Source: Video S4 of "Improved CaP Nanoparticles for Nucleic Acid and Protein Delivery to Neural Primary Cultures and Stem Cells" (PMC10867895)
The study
The authors develop "teleofection", a two-step way of making calcium phosphate nanoparticles, and use it to deliver DNA, RNA and proteins into cultured primary rodent cortical neurons, neural stem cells and cell lines.

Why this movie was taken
It is one of a series of close-ups of different spine and axon-terminal types in living neurons transfected with GFP. By file order this one is captioned as a GFP-outlined stubby spine; the next in the series is a branched spine, and the forked outline in the frames leaves some doubt which it is. GFP fills the cell and outlines its shape (white on black here); no specific treatment is stated. Single panel, no printed clock or scale bar. The methods give confocal z-stack projections (63x oil objective) at DIV25 or 65, one image every 2 min, about 0.066 µm per pixel; whether this clip keeps that spacing and scale is not stated.

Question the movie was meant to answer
Does the outline or position of the spine change over time, and if so, how?

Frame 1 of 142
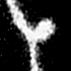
A living cortical neuron, filled with GFP, is holding out one blunt protrusion from a slender process, most likely a dendrite. Dendritic spines are usually the receiving side of excitatory synapses. Their shape rests on a branched actin network that continually polymerises at the membrane and disassembles further in, so a spine can keep its overall form while its edge shifts over minutes. Spine shape also matters for signalling: in other work, a thin neck slows the exchange of calcium and proteins with the shaft, whereas a stubby spine with a wide base is less isolated.

Here the protrusion opens broadly into the shaft with no distinct neck, and its GFP is continuous with the shaft's, which fits a stubby spine. It ends in a wide, slightly ragged head, where small points may be actin-driven ruffles, though noise at this magnification could look similar. The Y-shaped fork comes from the spine leaving the shaft where the shaft bends and thins, so I see a single head rather than a clearly branched spine; a short side branch remains possible. GFP reports cytoplasmic shape, not actin or synaptic contact, so the movie can test whether this spine's outline and position hold or remodel, but not whether the synapse is active.

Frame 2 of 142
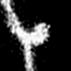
The spine keeps its identity over this interval while its edge is redrawn. Shaft and spine shift together by a similar amount, so most of the displacement is the whole process moving, or stage drift, rather than the spine sliding along the dendrite.

Relative to the shaft, the head stays about as long and its base stays wide with no neck forming, which supports the stubby reading. The cleft between spine and shaft changes from a sharp V to a rounder U, and the far edge of the head becomes more ragged, with a small knob at its tip. Local actin assembly and disassembly could reshape the membrane this way, particularly if frames are two minutes apart, but one step cannot separate that from noise.

The thin stretch of shaft beyond the spine looks thicker and the other side patchier with short side points. Because GFP texture varies with focus and noise, I would not yet call this swelling, thinning or new filopodia.

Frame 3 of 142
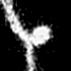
The spine has pulled its outline into a compact, rounded head that still joins the dendrite broadly. The forward-curling lobe and tip knob of the last frame are gone, and the head is now evenly filled with GFP. Its rounded shoulders make the junction look like a short waist, but the root is about as wide as in the last frame, so this is a change in the head's contour and not a neck forming. The single round head weakens the branched-spine reading.

Rounding like this could come from protrusive actin disassembling at the edge while cortical tension, probably with myosin II, draws the membrane in. A spine tilting in depth would look similar in a projection. The head's fuller signal is not good evidence of swelling, because its outlined area is unchanged and the patchy shaft beside it has also filled in.

Shaft and spine shift together again, so the spine keeps its attachment site. The fine fringes around both change each frame and cannot be called filopodia.

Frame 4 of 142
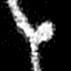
The spine has exchanged its rounded head for a more angular, smaller one on the same broad root. The head's outline covers about 14% less area than in the last frame and ends in a flattened far side, while the root keeps nearly the same width, so the waist-like look of the last frame came from the rounded head and the stubby reading holds. This is not growth, and one step of shrinkage is no larger than an outline can flicker from noise or focus.

Actin disassembling at the edge could draw the head in, and in other work net actin flow in spines of cultured hippocampal neurons is about 0.14 µm per minute (PMC2771285), fast enough to redraw an edge between frames if they are two minutes apart. Turning in depth could equally foreshorten the head in a projection.

Dendrite and spine are displaced together again, leaving the attachment site unchanged. The horizontal dark bands across the dendrite suggest movement during scanning rather than organelles excluding GFP, and they make fine edge detail less trustworthy. A faint strand now lies alongside the dendrite opposite the spine, possibly a thin neighbouring process, but one frame cannot establish that.

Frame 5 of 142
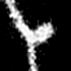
The spine has taken on a slimmer, slightly longer form while keeping its broad root. The dendrite is displaced away from the spine's side, but the far end of the head stays almost where it was, so this time they do not move fully together. The head also loses breadth and its flattened end gives way to short points. Because length is gained as width is lost, redistribution of existing cytoplasm is more likely than growth, probably with actin pushing at the tip while the sides draw in. A tilt in depth or movement during the scan could also produce this.

The cleft is a rounded U again and no neck has formed, so the base still fits a stubby spine. The dimmer patch under the root may be a thinner part of the junction, but GFP alone cannot show that.

The faint strand beside the dendrite is gone, leaving only small bumps, which weakens my suggestion of a neighbouring process. The points on the head are no larger than earlier flicker, so they cannot be called new filopodia or branches.

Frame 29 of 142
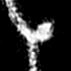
The spine has kept its place on the dendrite and its overall size across this longer interval, roughly 48 minutes if frames are two minutes apart. It still carries one blunt head, with no second head to suggest a branched spine. Its root stayed broad almost throughout, about as wide as at the start, and only in this frame has it pinched on both sides, by about a fifth. Actin disassembling at the sides under cortical tension could narrow it this way, though tilt in depth could mimic it and one frame cannot make it a neck.

Dendrite and spine swing back and forth together by about half a micrometre (at the methods' scale) every three to four frames. This regular movement of the whole field probably comes from the stage or acquisition, so it should not be read as spine motility.

The dendrite on the thicker side of the spine has become slightly narrower, with a more broken GFP signal, while the head and junction stay well filled. Mitochondria excluding GFP or local thinning are possible, but a focus shift would also show first in a dim shaft, so this is not evidence of damage.

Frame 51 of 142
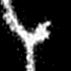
The spine has kept its attachment site over roughly 44 minutes, if frames are two minutes apart, but its root has stayed narrower than it was in the first hour. The pinch seen last time has not reversed: through this interval the root averages about 15% less width than before, while the head's average breadth hardly changes. Slow loss of actin support at the root's sides, or a gradual tilt of the spine, could do this. The root is still most of the head's width, so this remains a stubby form and not a neck.

The head now ends in two blunt points around a notch, but it was a single rounded lobe just beforehand, so this is not yet a branched spine. Uneven actin assembly at the tip could push out such points, though noise or tilt could cut a similar notch.

The dendrite on the thicker side shows another lasting change: a lumpy ledge along its flank opposite the spine persists through the minutes before this frame. It may be dendrite bulging around organelles that exclude GFP, such as mitochondria, or a GFP-filled process lying alongside, which reopens the possibility I set aside at frame 5. The thin dendrite keeps its width and a continuous signal, which argues against bleaching or fragmentation there.

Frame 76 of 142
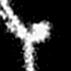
The dendrite has begun to broaden on both sides of the spine, over roughly 50 minutes if frames are two minutes apart. The thin stretch held steady at first, then widened by about a quarter in the later part of the interval, and the GFP outline of the thicker side broadened too. The spine head's average breadth has barely changed, which argues against simple brightening or defocus of the whole field. Cytoplasm moving into the dendrite could widen it, though a focus change along a sloping dendrite is still possible.

The spine stays at the same site. Its tip carried two points with a notch for several successive frames around 60 to 67, longer than the single-frame notch seen last time, and again just before this frame, but it rounded over each time. This looks like a recurring fluctuation of the tip, not a branch taking hold. The head is now its broadest yet in this one frame, with an outlined area no larger than it reached earlier in the interval, so this is not evidence of lasting growth.

Beside the thicker dendrite, the former ledge became a strand that splayed away from the shaft around frames 61 to 65 and met it at a shoulder near the spine. This favours a GFP-filled neighbouring process or side protrusion over bulging around mitochondria. Whether it joins the dendrite or merely overlaps it in projection remains unresolved.

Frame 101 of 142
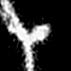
The dendrite has gone on broadening over roughly another 50 minutes, if frames are two minutes apart. The thin stretch beyond the spine now averages about 40% wider than in the first hour and a half, and the thicker side is also at its broadest so far, while the spine head averages the same breadth as before. Cytoplasm entering both arms, or organelles occupying them, could widen the dendrite, but a slow change of focus along it could add to the effect.

The spine has held its site and still has one head. The lobe seen last time is now a slimmer wedge, but width and end shape varied just as much over the preceding few minutes, and a notch reopened and closed again, so neither shrinkage nor branching has taken hold. Its root stays at the narrower width it reached earlier, still without a distinct neck.

The side strand first stood out more clearly, with a dark gap between it and the thicker dendrite in the middle of the interval, and now lies closer and merges with the shaft near the spine. A strand pressed against the dendrite, or a widened dendrite containing GFP-excluding organelles such as mitochondria, both remain possible.

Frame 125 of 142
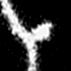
The dendrite swelled to its greatest width early in this interval and has since slimmed, over roughly 48 minutes if frames are two minutes apart. The thin stretch peaked around frame 109, more than half again as wide as at the start, then lost part of that gain. The thicker side followed a similar course. The spine head did not slim with them: its outlined area rose by about a tenth in the last part of the interval. Cytoplasm redistributing between dendrite and spine could fit this, but tilt or a change of focus could also exchange their apparent sizes.

The strand along the thicker dendrite stayed visible until about frame 115 and is now gone as a separate line, with GFP filling a more continuous shaft through the preceding few minutes. Only a small shoulder near the spine keeps reappearing. A side protrusion that retracted or fused into the shaft could leave such a stub, a neighbouring process could have moved away or out of focus, and mitochondria leaving the stretch could also close the gaps. GFP alone cannot separate these.

The spine stays at its site with a single head. Its base narrowed to a waist and widened again in the minutes before this frame, and a side point and a hooked lobe came and went, so the present pointed wedge is another passing shape. No branching has appeared.

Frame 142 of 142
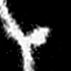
The spine ends the movie at the same site on the dendrite, still with one head and no second branch. Over the last few minutes its head went from a slim wedge to a two-pointed tip and then to a broad, blunt lobe, and no such shape lasted. Beneath this flicker the spine has changed slowly: compared with the opening minutes its tip averages about 15% farther from the dendrite and its root about 15% narrower, while the head's breadth is the same. If frames are two minutes apart, this took about 4.7 hours. Slow actin remodelling could lengthen a stubby spine this way, but a gradual tilt would look similar, and the narrowest part is still about two-thirds of the head's width, so no durable neck has formed.

On the thicker dendrite, a dim strand has returned intermittently along the flank opposite the spine, set off from the shaft by gaps in some frames and merged with it in others, including most of its length now. Its disappearance at frame 125 was therefore not a lasting simplification. A thin process shifting in and out of contact or focus is possible, as are GFP-excluding organelles inside the shaft. The thin dendrite stays about a third wider than at the start.

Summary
A dendritic spine is usually the receiving side of an excitatory synapse. Its form depends on actin that assembles at the membrane and disassembles further in, so its edge can keep changing while its attachment persists. Here one GFP-filled spine stays at the same bend of its dendrite from frame 1 to 142, about 4.7 hours if frames are two minutes apart (the interval is not stated for this clip).

The head's outline flickers in nearly every frame: ragged at first, rounded at frame 3 (about 4 min), blocky at frame 29 (56 min), two-pointed at frame 51 (1.7 h) and around frames 60 to 67, a full lobe at frame 76 (2.5 h), a wedge at frame 101 (3.3 h) and blunt at the end. Slower changes lie beneath. The root narrows by about 15% around frame 29 and stays narrower, and by the end the tip averages about 15% farther out, while the head's average breadth does not trend. The dendrite widens on both sides of the spine from about frame 66, is widest near frame 109 (3.6 h), then partly slims. A strand beside the thicker dendrite stands apart most clearly at about frames 61 to 95, disappears by frame 125 (4.1 h) and returns intermittently.

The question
The outline changes; the attachment site does not visibly slide. Frame-to-frame changes of the head are not carried over to the next frame, and the dendrite beside it flickers by a similar fraction of its width. They could be noise, or actin remodelling faster than the frame interval; in other work actin filaments in spines turn over within tens of seconds (PMC2771285). The lasting changes are the narrower root and slight lengthening, and a slow tilt could contribute to both.

In position, spine and dendrite swing together by about half a micrometre (at the methods' scale) every three to four frames, on top of a slow drift. Other clips of this series show the same rhythm, so the swing is probably from the stage or acquisition and not spine motility.

A stubby spine fits best: there is one head, no durable neck, and the clip captioned as a branched spine shows a different scene. Light microscopy can miss short necks and overcount stubby spines (PMC4255500), so a hidden neck is not excluded.

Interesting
1. The dendrite widens and partly slims while the spine head keeps its breadth. The thin stretch grows from about 6.8 to 10.9 pixels across (roughly 0.45 to 0.7 µm if the methods' scale applies) and ends near 9. Confidence is good that the outline widens, low for the cause: cytoplasm or organelles entering, or focus changing along a sloping dendrite. Z-stacks with a membrane marker, drift-corrected along several dendrites, would separate these.

2. The root narrows around frame 29 and does not regain its early width. This could slow molecular exchange with the dendrite. Confidence is moderate for the outline and low for function. Photoactivated GFP in the head, with super-resolution imaging, would test whether exchange slows.

3. The strand beside the thicker dendrite splays away, merges, vanishes and partly returns (frames 61 to 65, 101, 125, 133 to 140). It could be a neighbouring process, a side protrusion or dendrite around GFP-excluding mitochondria. Membrane and mitochondrial markers in full z-stacks, or correlative electron microscopy, would identify it.

